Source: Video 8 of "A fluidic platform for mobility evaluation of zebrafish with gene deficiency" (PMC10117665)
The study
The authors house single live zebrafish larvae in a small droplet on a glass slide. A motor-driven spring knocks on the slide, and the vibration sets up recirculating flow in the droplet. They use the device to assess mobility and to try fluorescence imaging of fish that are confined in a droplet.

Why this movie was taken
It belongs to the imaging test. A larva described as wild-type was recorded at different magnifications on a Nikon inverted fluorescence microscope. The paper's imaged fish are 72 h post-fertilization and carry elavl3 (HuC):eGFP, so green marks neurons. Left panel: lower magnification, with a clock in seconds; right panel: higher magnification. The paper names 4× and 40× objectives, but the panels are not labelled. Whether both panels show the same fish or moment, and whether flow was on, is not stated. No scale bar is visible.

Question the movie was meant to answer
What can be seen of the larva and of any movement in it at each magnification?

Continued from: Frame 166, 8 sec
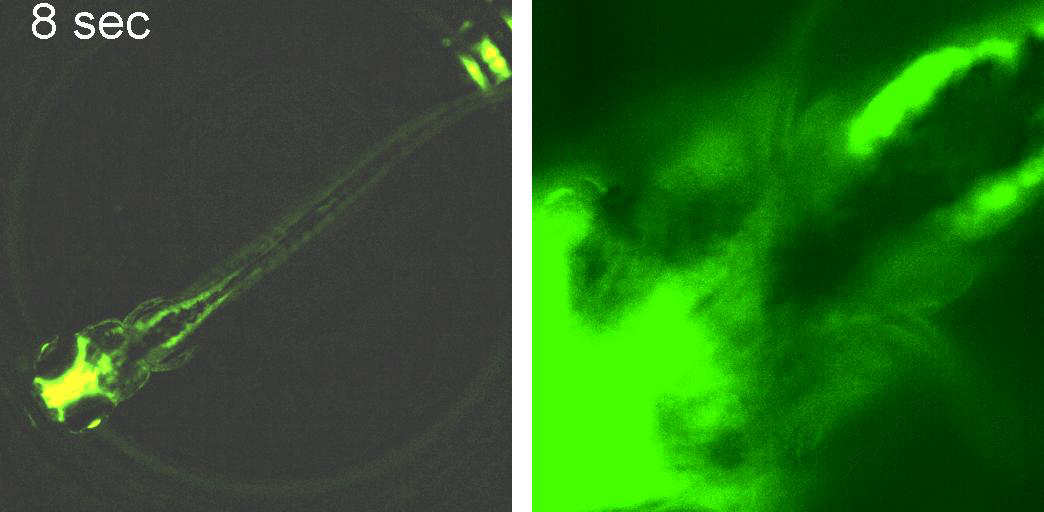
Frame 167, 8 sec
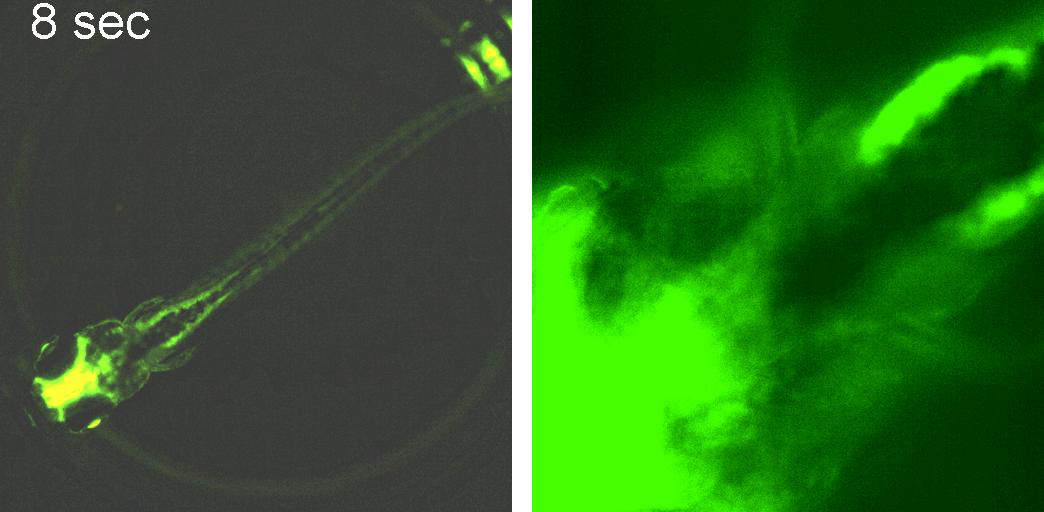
The larva in the closer view carries its fourth bout into the opposite phase. The partner fin, which had turned partway back toward the tail, swings forward until its outline leans toward the head, while the fin that led the bout appears to fold partway back, its curved outline flattening toward the tail. The third bout showed the same sequence, so motor circuits on the two sides probably repeat a set pattern: abductor muscles open one fin as adductors draw in the other. A knock might have triggered the bout, but would not easily explain this reversal.

Both trunk bands swing strongly away from the newly opened fin, while the hindbrain edge mainly returns tailward from its earlier headward shift and moves only a little sideways. The front trunk therefore pivots or flexes behind the head rather than being displaced as one unit. Recoil from the opening fin could do this, as could a slight trunk bend timed with it.

In the low-magnification view, the larva stays at rest with its fins folded.

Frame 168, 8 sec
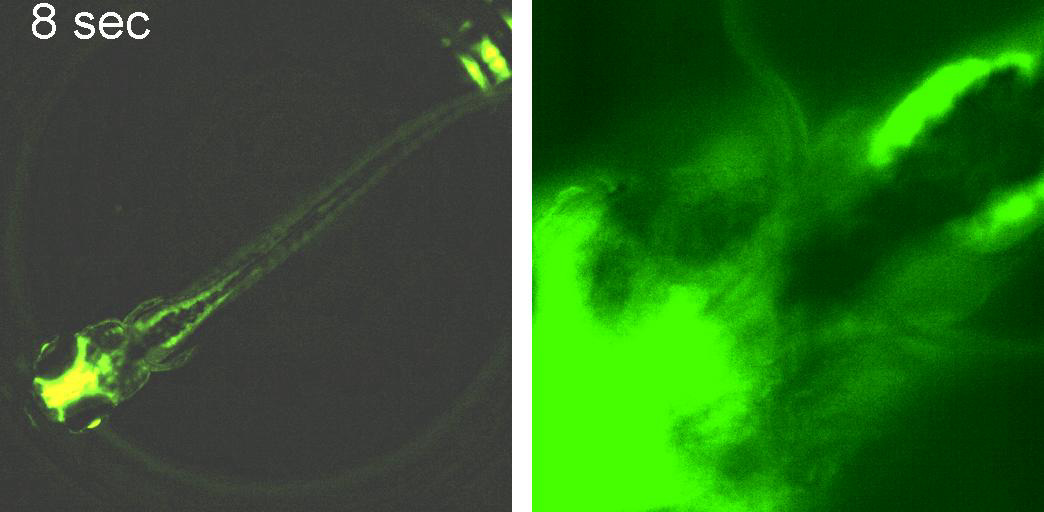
The larva in the closer view extends the second phase of its fourth bout. The partner fin, which had just begun to lean toward the head, opens farther, and its thin outline now arcs well forward from its base. The opposite fin points tailward in a flatter outline, probably still folding. Continued abductor contraction on one side and adductor contraction on the other would explain this, although the sampled frames could miss a complete extra stroke.

Both trunk bands move farther sideways, away from the partner fin, and somewhat tailward, reaching the largest displacement seen so far. The hindbrain edge moves the same way by about half as much. The tailward part fits recoil from a fin pushing water forward, and the larger sideways part fits continued pivoting or slight flexing behind the head. The bands keep their shape, so a strong local bend is unlikely, though drift could add to the shift.

In the low-magnification view, the larva still rests with its fins folded and tail unbent.

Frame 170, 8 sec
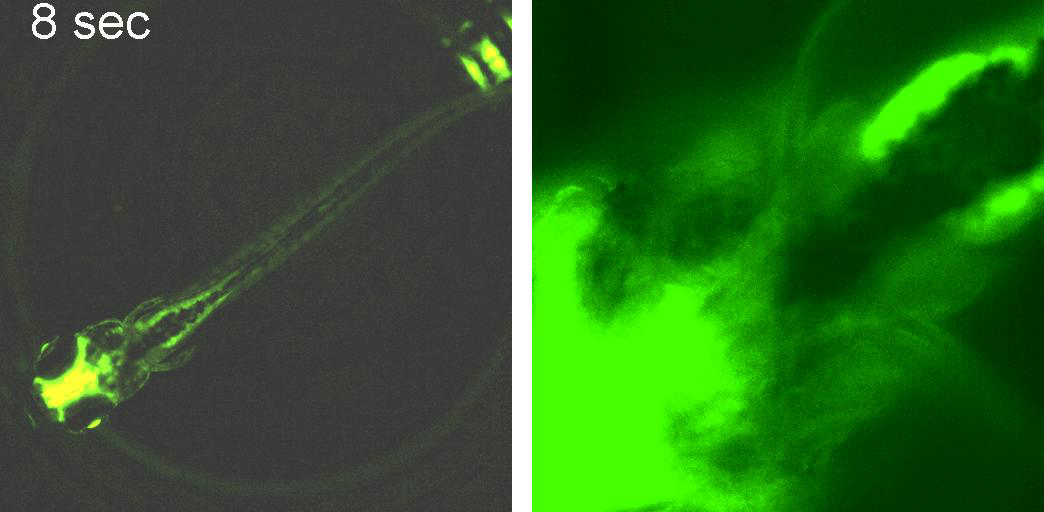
The larva in the closer view reverses its fins again and carries the fourth bout into a third phase. The partner fin, which had arced toward the head, swings back through a nearly perpendicular posture until its outline slants toward the tail. Meanwhile the leading fin, which had lain flat, opens again, its outline curving away from the trunk. Unlike the end of the third bout, this return comes with a clear opening on the other side. The alternating motor drive is therefore probably still running, with adductor muscles drawing in one fin as abductors lift the other. A single knock would not readily explain repeated reversals.

Both trunk bands shift headward and toward the folding fin, mostly early in the interval, undoing part of their tailward displacement. The hindbrain edge moves less clearly, so slight pivoting or flexing may add to recoil. No swim-like bend appears.

In the low-magnification view, the larva still rests with its fins folded.

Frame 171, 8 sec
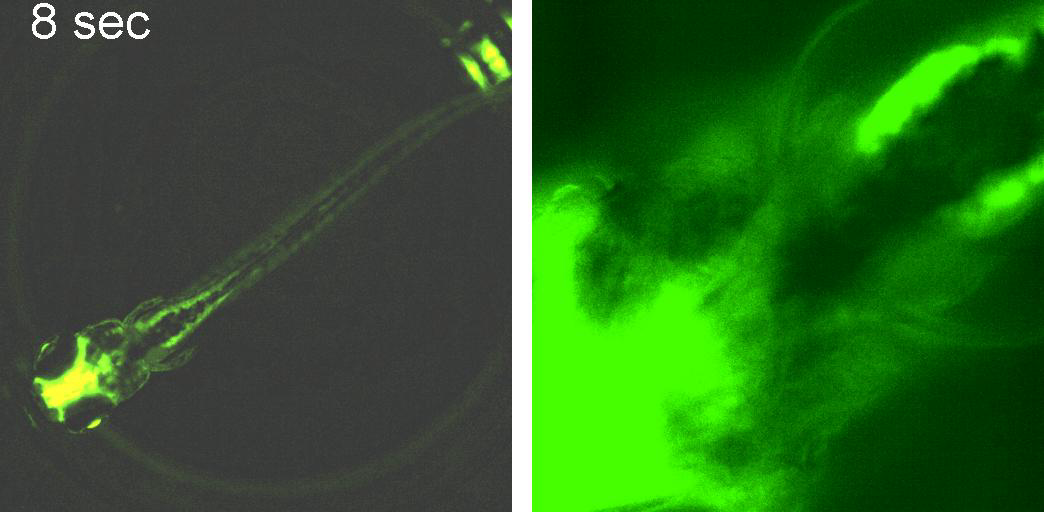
The larva in the closer view abruptly shows both pectoral fins in their resting posture, so the last part of its fourth bout was probably not shown. The leading fin, which had reopened in the third phase, lies folded with a flat outline pointing tailward, and the partner fin curves toward the tail. Adductor muscles and elastic recoil would bring the fins in this way, but any strokes between the third phase and this rest are missing.

The front trunk has lost most of its sideways displacement between neighbouring frames, as at the end of the third bout. The slow return after the second bout took about half a clock second. A cut in the recording explains the instant return better than any passive relaxation, and a sudden corrective bend would be expected to leave some movement behind. The number of phases seen in this bout is therefore a minimum.

In the low-magnification view, the larva still rests with its fins folded.

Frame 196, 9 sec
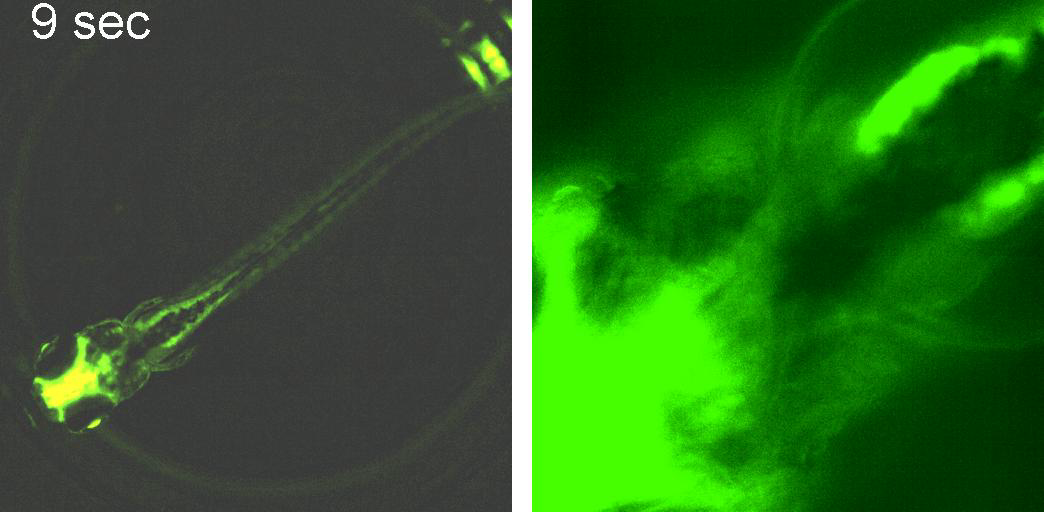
The larva in the closer view rests and then beats its fins through several rapid alternations. Both fins first hold still near rest. The fin that led the third and fourth bouts then appears far out in one step, with the trunk already displaced and without the headward shift that opened those bouts, so the start was probably cut and the pause length is unknown. After that, the two fins exchange the open position repeatedly, about every one or two frames, until both are drawn in. Abductors on one side and adductors on the other probably act in turn. Larval fins can beat near 30 Hz [PMC4097112], too fast for about 20 frames per clock second, so the apparent stroke order and rate may be misleading.

The front trunk swings sideways by clearly visible amounts and creeps back when the fins stop, as after the second bout. Just afterwards, both dark eye margins shift against the brain within about a tenth of a clock second. One enters the head signal as the other withdraws, though the head hardly moves. The larva has probably made a saccade, turning both eyes together.

The low-magnification larva shows no clear movement.

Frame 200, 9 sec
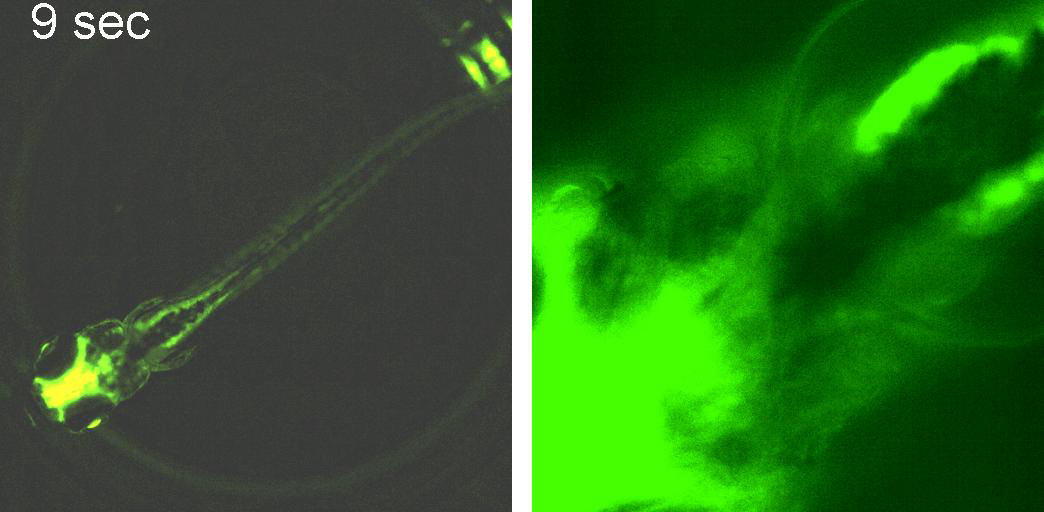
The larva in the closer view rests after its fifth recorded bout. Both pectoral fins stay close to the postures they reached when drawn in, and no new left-right exchange follows, so the alternating motor drive has probably fallen again. The trunk bands complete the last small part of their sideways return. Such slow settling fits passive recoil, and the return to nearly the same posture supports it as the usual resting position.

The eyes largely hold the new position reached after the bout. The dark gap at the border of the head signal is the margin of one pigmented eye, and it stays in view with only a slight retreat while the head is almost still. Holding a new eye position in this way is what would be expected after a saccade: in older larvae, spontaneous saccades are followed by a slow drift of the eyes back toward centre [PMC5050213]. The gap says nothing about silencing of neurons in the brain.

In the low-magnification view, the larva also remains at rest, its fins folded and tail unbent.

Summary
Zebrafish larval pectoral fins are driven by opposing abductor and adductor muscles under motor neuron control, and can beat without a tail-beat swim. The elavl3:eGFP reporter marks neural tissue and does not report firing.

In the low-magnification view, the larva is already beating its fins at 0 s and alternates them several times until about 0.8 s. Its tail sweeps once to one side and glides back by about 1 s. The fins then stay folded and the body still through 9 s.

The closer view shows five stretches of fin beating, at about 0–1, 3–4, 5, 8 and 9 s. Fins alternate, and the front trunk swings sideways and returns. Body position and fin posture jump between neighbouring frames near 1.3, 3.6, 5.4, 8.5 and 9.1 s, with heart timing also broken, so time was probably cut from this view. Some bout starts, bout ends and rests are therefore not fully recorded. Near the end both eyes shift together, probably in a saccade.

The heart beats in both views, about 2 times per clock second at low magnification and 1.8–1.9 in the closer view.

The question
The movie answers the question well for gross movement. At low magnification, the brain, eyes, most of the tail and both fins can be followed. The extended fin at 0 s and the folded fins at 3, 5, 8 and 9 s show movement followed by rest, with no sustained swim. The heartbeat can also be followed. The closer view, about five times larger, adds single fin outlines, as in the forward-leaning fin at 3 and 8 s against its tailward posture at 5 s. It also shows small trunk shifts, eye margins and two heart regions pulsing about a fifth of a cycle apart, probably atrium and ventricle. Saturated, blurred head signal prevents single neurons from being resolved, and neural activity is not measured.

The panels match closely in head anatomy, posture and the uneven start of the two trunk bands, so they may show the same fish, but fin timing shows that they are not simultaneous. About 20 frames per clock second is too few to count fin strokes if they approach the 30 Hz reported elsewhere [PMC4097112]. Unknown flow prevents any attribution to it.

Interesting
1. The heart keeps its pace while the fins and body rest, and the two heart regions stay in sequence. Confidence in the heartbeat is high; the chamber identities are probable. The same recordings could give heart rate alongside mobility, if the true frame rate and temperature were known.

2. The front trunk swings to the same side in every bout, further when one particular fin opens, and returns slowly when its settling is recorded. Recoil and a slight trunk bend coordinated with the fins, as in slow swims [PMC3281131], are both possible. Uncut high-speed video with logged knocks would separate them and show whether the similar opening of the third and fourth bouts is a fixed pattern.

3. The dark gap within the head signal is an eye margin at the edge of the view. It is present from 0 to 3 s, largely out of view until 9 s, then re-enters within about a tenth of a clock second as the other eye's margin withdraws. A paired eye movement is likely; tracking both whole eyes would confirm it.

